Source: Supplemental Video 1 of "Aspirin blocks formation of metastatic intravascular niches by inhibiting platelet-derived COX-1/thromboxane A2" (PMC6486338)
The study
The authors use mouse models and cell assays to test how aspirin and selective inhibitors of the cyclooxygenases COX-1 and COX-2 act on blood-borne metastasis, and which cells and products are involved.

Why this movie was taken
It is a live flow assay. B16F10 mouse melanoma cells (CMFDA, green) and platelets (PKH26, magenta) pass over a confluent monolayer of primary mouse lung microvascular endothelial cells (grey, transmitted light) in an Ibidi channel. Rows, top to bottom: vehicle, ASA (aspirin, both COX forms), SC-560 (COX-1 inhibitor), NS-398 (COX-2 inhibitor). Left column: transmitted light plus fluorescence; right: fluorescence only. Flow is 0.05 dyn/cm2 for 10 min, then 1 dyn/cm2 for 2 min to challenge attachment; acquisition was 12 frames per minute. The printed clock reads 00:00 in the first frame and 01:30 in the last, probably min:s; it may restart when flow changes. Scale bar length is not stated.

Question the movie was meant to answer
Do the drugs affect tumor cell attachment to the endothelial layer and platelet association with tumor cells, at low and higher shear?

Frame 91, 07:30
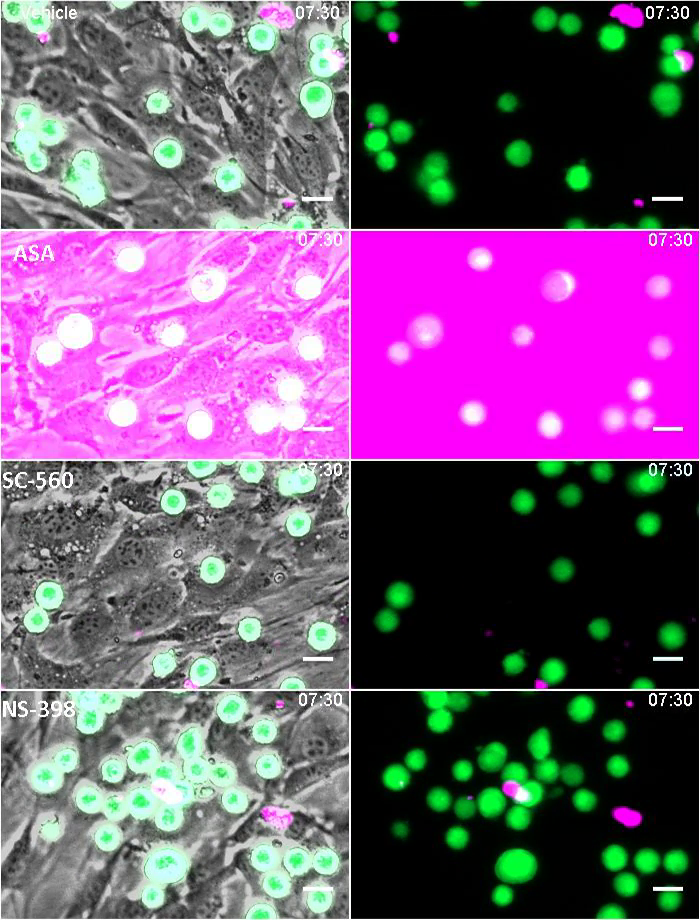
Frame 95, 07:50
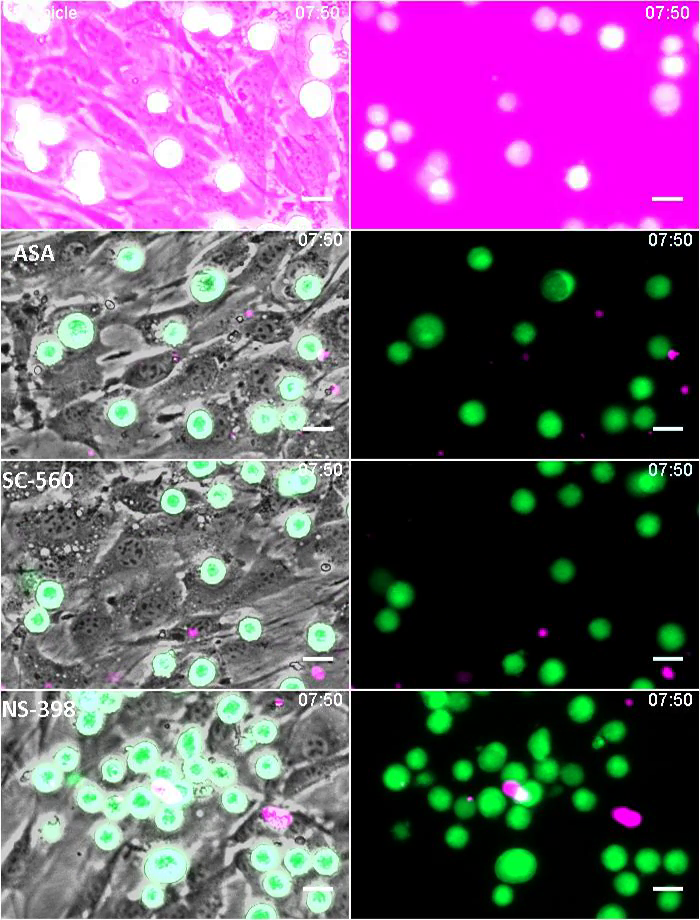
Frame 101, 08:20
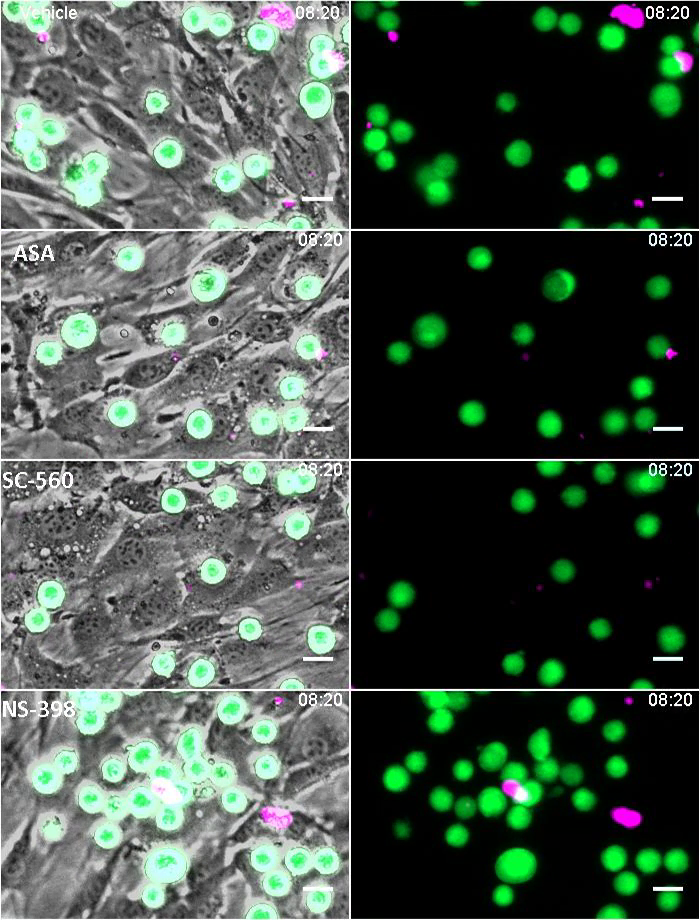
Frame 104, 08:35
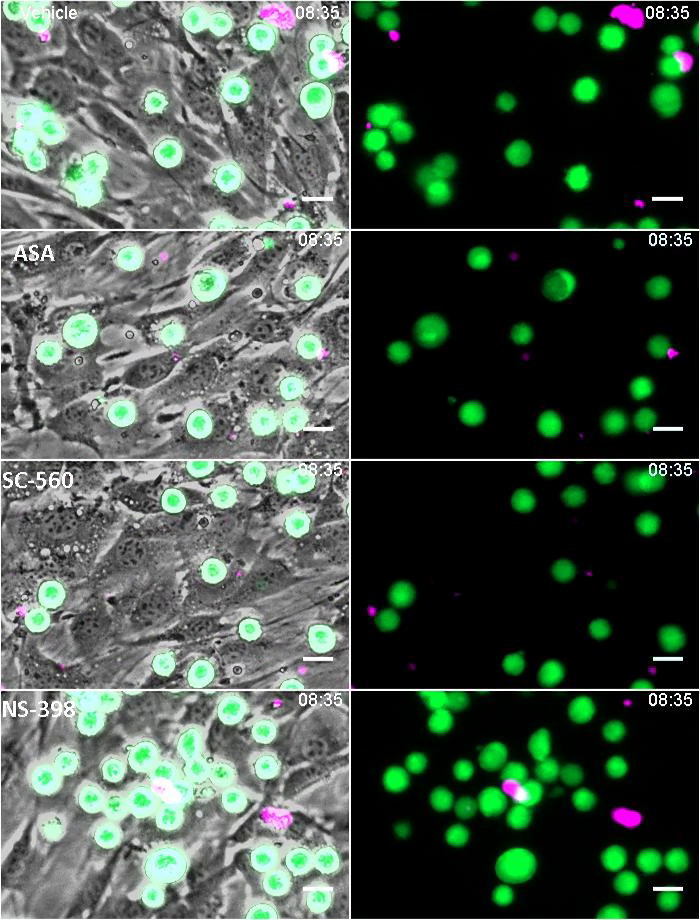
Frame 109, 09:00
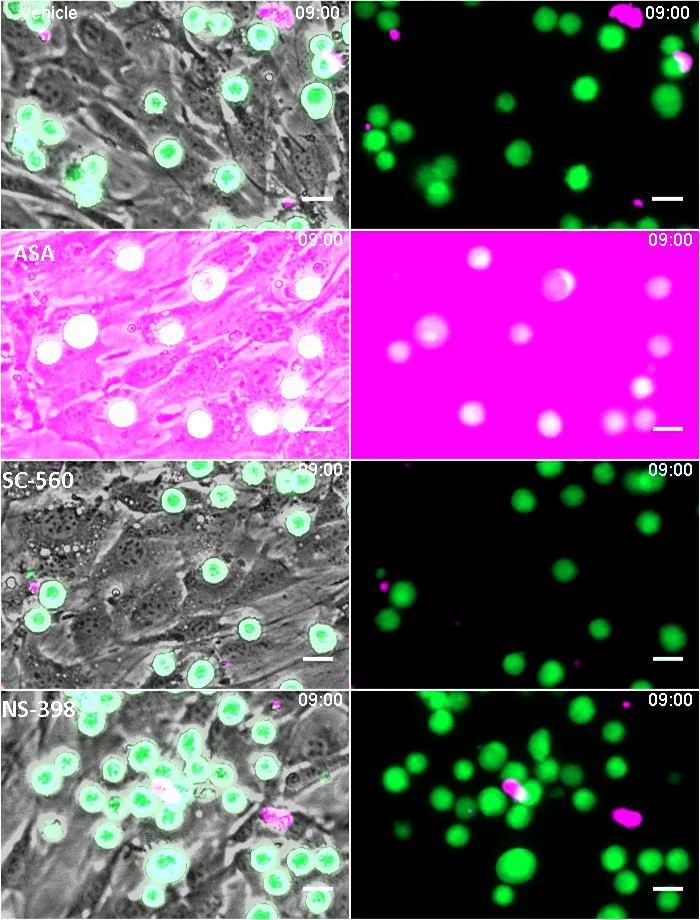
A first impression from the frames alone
One attached tumor cell turns dim, broad and dark in transmitted light while its neighbours stay round and bright. Seen: from about 07:30 one member of this group carries weaker, more diffuse CMFDA signal. By 08:10-10:00 it lies as a blurred patch beside brighter cells. After the restart it persists to 01:30 as a dim oval, wider than round neighbours, without their bright rim in transmitted light. It does not move off at 1 dyn/cm2. The notes say most cells stay round, so this is an exception. Inference: the cell could be flattening or beginning to insert into the monolayer, which would lower its drag. It could equally be leaking dye while dying, or be a cell held out of focus on top of others. Spreading within about 10 min would be early and worth confirming.

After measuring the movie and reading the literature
One stuck tumor cell slowly loses its roundness
In the untreated channel, one melanoma cell (1 of 57 checked) that was stuck from the first frame gradually became dimmer, softer-edged and partly dark in transmitted light over about ten minutes, but this movie cannot settle whether it was flattening, starting to die or out of focus.

One tumor cell in the vehicle row behaves unlike the rest: 1 of 57 cells measured in the four panels at the last frame. What it is doing cannot be settled here, because there is no z-stack or death dye, and the one test the pixels allow does not favor spreading.

What is seen. It is the large bright cell already stuck to the endothelium in the first frame. Two more cells arrive in the second and third minutes and settle against it. Fitted together with them, its brightness falls from about 257 to 232 by frame 32, 187 by frame 60, 152 by frame 104 and 120 at the end, while its edge softens from 1.4 to 3.7 pixels. The first reader's start, 07:30, is only when an overlying cell moved off. The exposed part is dark in transmitted light, where round cells have a bright rim. It has the softest edge of the 57 and, narrowly, the dimmest ring; the runner-up keeps its full rim.

What it means. The reader's test was constant dye with growing area for spreading, falling dye for leakage. Total signal falls to 58%, but round neighbours also lose about 20-30%, so the extra loss is perhaps 15-30%, uncertain because early pixels are saturated. Area at half brightness grows only 5%. The faint footprint grows 15%, but simply blurring and dimming the early cell gives the same gain and fits the late cell nearly as well as a model that also enlarges it.

I still rank early flattening first, at about 40%, because of the transmitted light: the rim is lost on one side, and the dark interior is unlike the pale discs of out-of-focus cells here. It also keeps most of its dye and its place. Death with slow leakage is close behind, about one in three; defocus is about one in five. Insertion between endothelial cells is not shown. Holding at 1 dyn/cm2 says little: the paper reports that this shear did not alter tumor cell adhesion.

The paper counts cells and platelet contacts and, in passages read, does not discuss shape. Its Figure S10C pictures flat B16F10 cells on the same monolayer, time not given. Spreading over endothelium is an established first step of B16F10 transmigration, filmed over hours without flow, and melanoma flattening into a monolayer is described. All that might be new is an early start under flow, in one crowded cell, with no second movie. A z-stack and a death dye would settle it.

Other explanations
1. Dying or membrane-compromised cell: about 33%.
For: lost refractivity, bright puncta that could be blebs, 15-30% extra dye loss, neighbours unaffected.
Against: slow, partial loss without a step, diffuse cloud or detachment. Needs a death dye; not excluded.

2. Round cell out of focus or held above others: about 20%, raised after a check.
For: blur plus dimming, with no growth, fits nearly as well as any model and gives the whole footprint gain; the stack is crowded.
Against: this cell lay first and the others came onto it. At NA 0.30 a blur this large would need roughly 10-20 micrometres of defocus (inference; scale not stated). Drifting out-of-focus cells look like pale discs, this one is dark with structure. Blur does not remove signal. Needs a z-stack.

3. Bleaching, clipping or the late focus/stage shift as the whole cause: under 5%. Signal loss is common to measured cells but they stay sharp; the shift follows frame 121.

4. A different cell swapped in: under 5%; followed through the pile-up.

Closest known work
PMC8218694 (opened): nearest. B16F10 on bEnd.3 endothelium in an Ibidi channel; spreading over the endothelium is the first named step of transmigration. Same cell line and step. Differs: no shear, 4 h, a frame every 4-5 min; the authors saw no intercalation of individual tumor cells. No minute-scale onset in the passages read. What is left as new is only a possible start within minutes under flow, in one cell.

PMC6433661 (opened): B16F10 intercalating into brain endothelium, fixed at 8 h; said to intercalate rapidly.

PMC4266671 (opened): uveal melanoma intercalates and flattens into a monolayer. Different tumor.

PMC13115945 (opened): B16 arrest under shear; no passage on spreading came up.

PMC6699134 (abstract only): breast cancer cells elongated within one hour in brain microvessels.

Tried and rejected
- Onset at 07:30: rejected; decline from about frame 32, and frames 91-100 are an unmasking.
- Growth of the cell: half-maximum area only +5%; faint footprint +15% is explained by blur. This went against flattening, so its probability was lowered and defocus raised.
- Count of 62 cells: corrected to 57 after removing scale bars and other non-cells.
- A second example: the right-edge teardrop cell has nearly the same ring score (129) but keeps its rim and shrinks.
- Failed or unstable fits: reference R3 at f150, three-cell fits at f92, f100, f120; not relied on.
- First registration script failed, replaced in a check.
- Further literature searches gave no closer match.

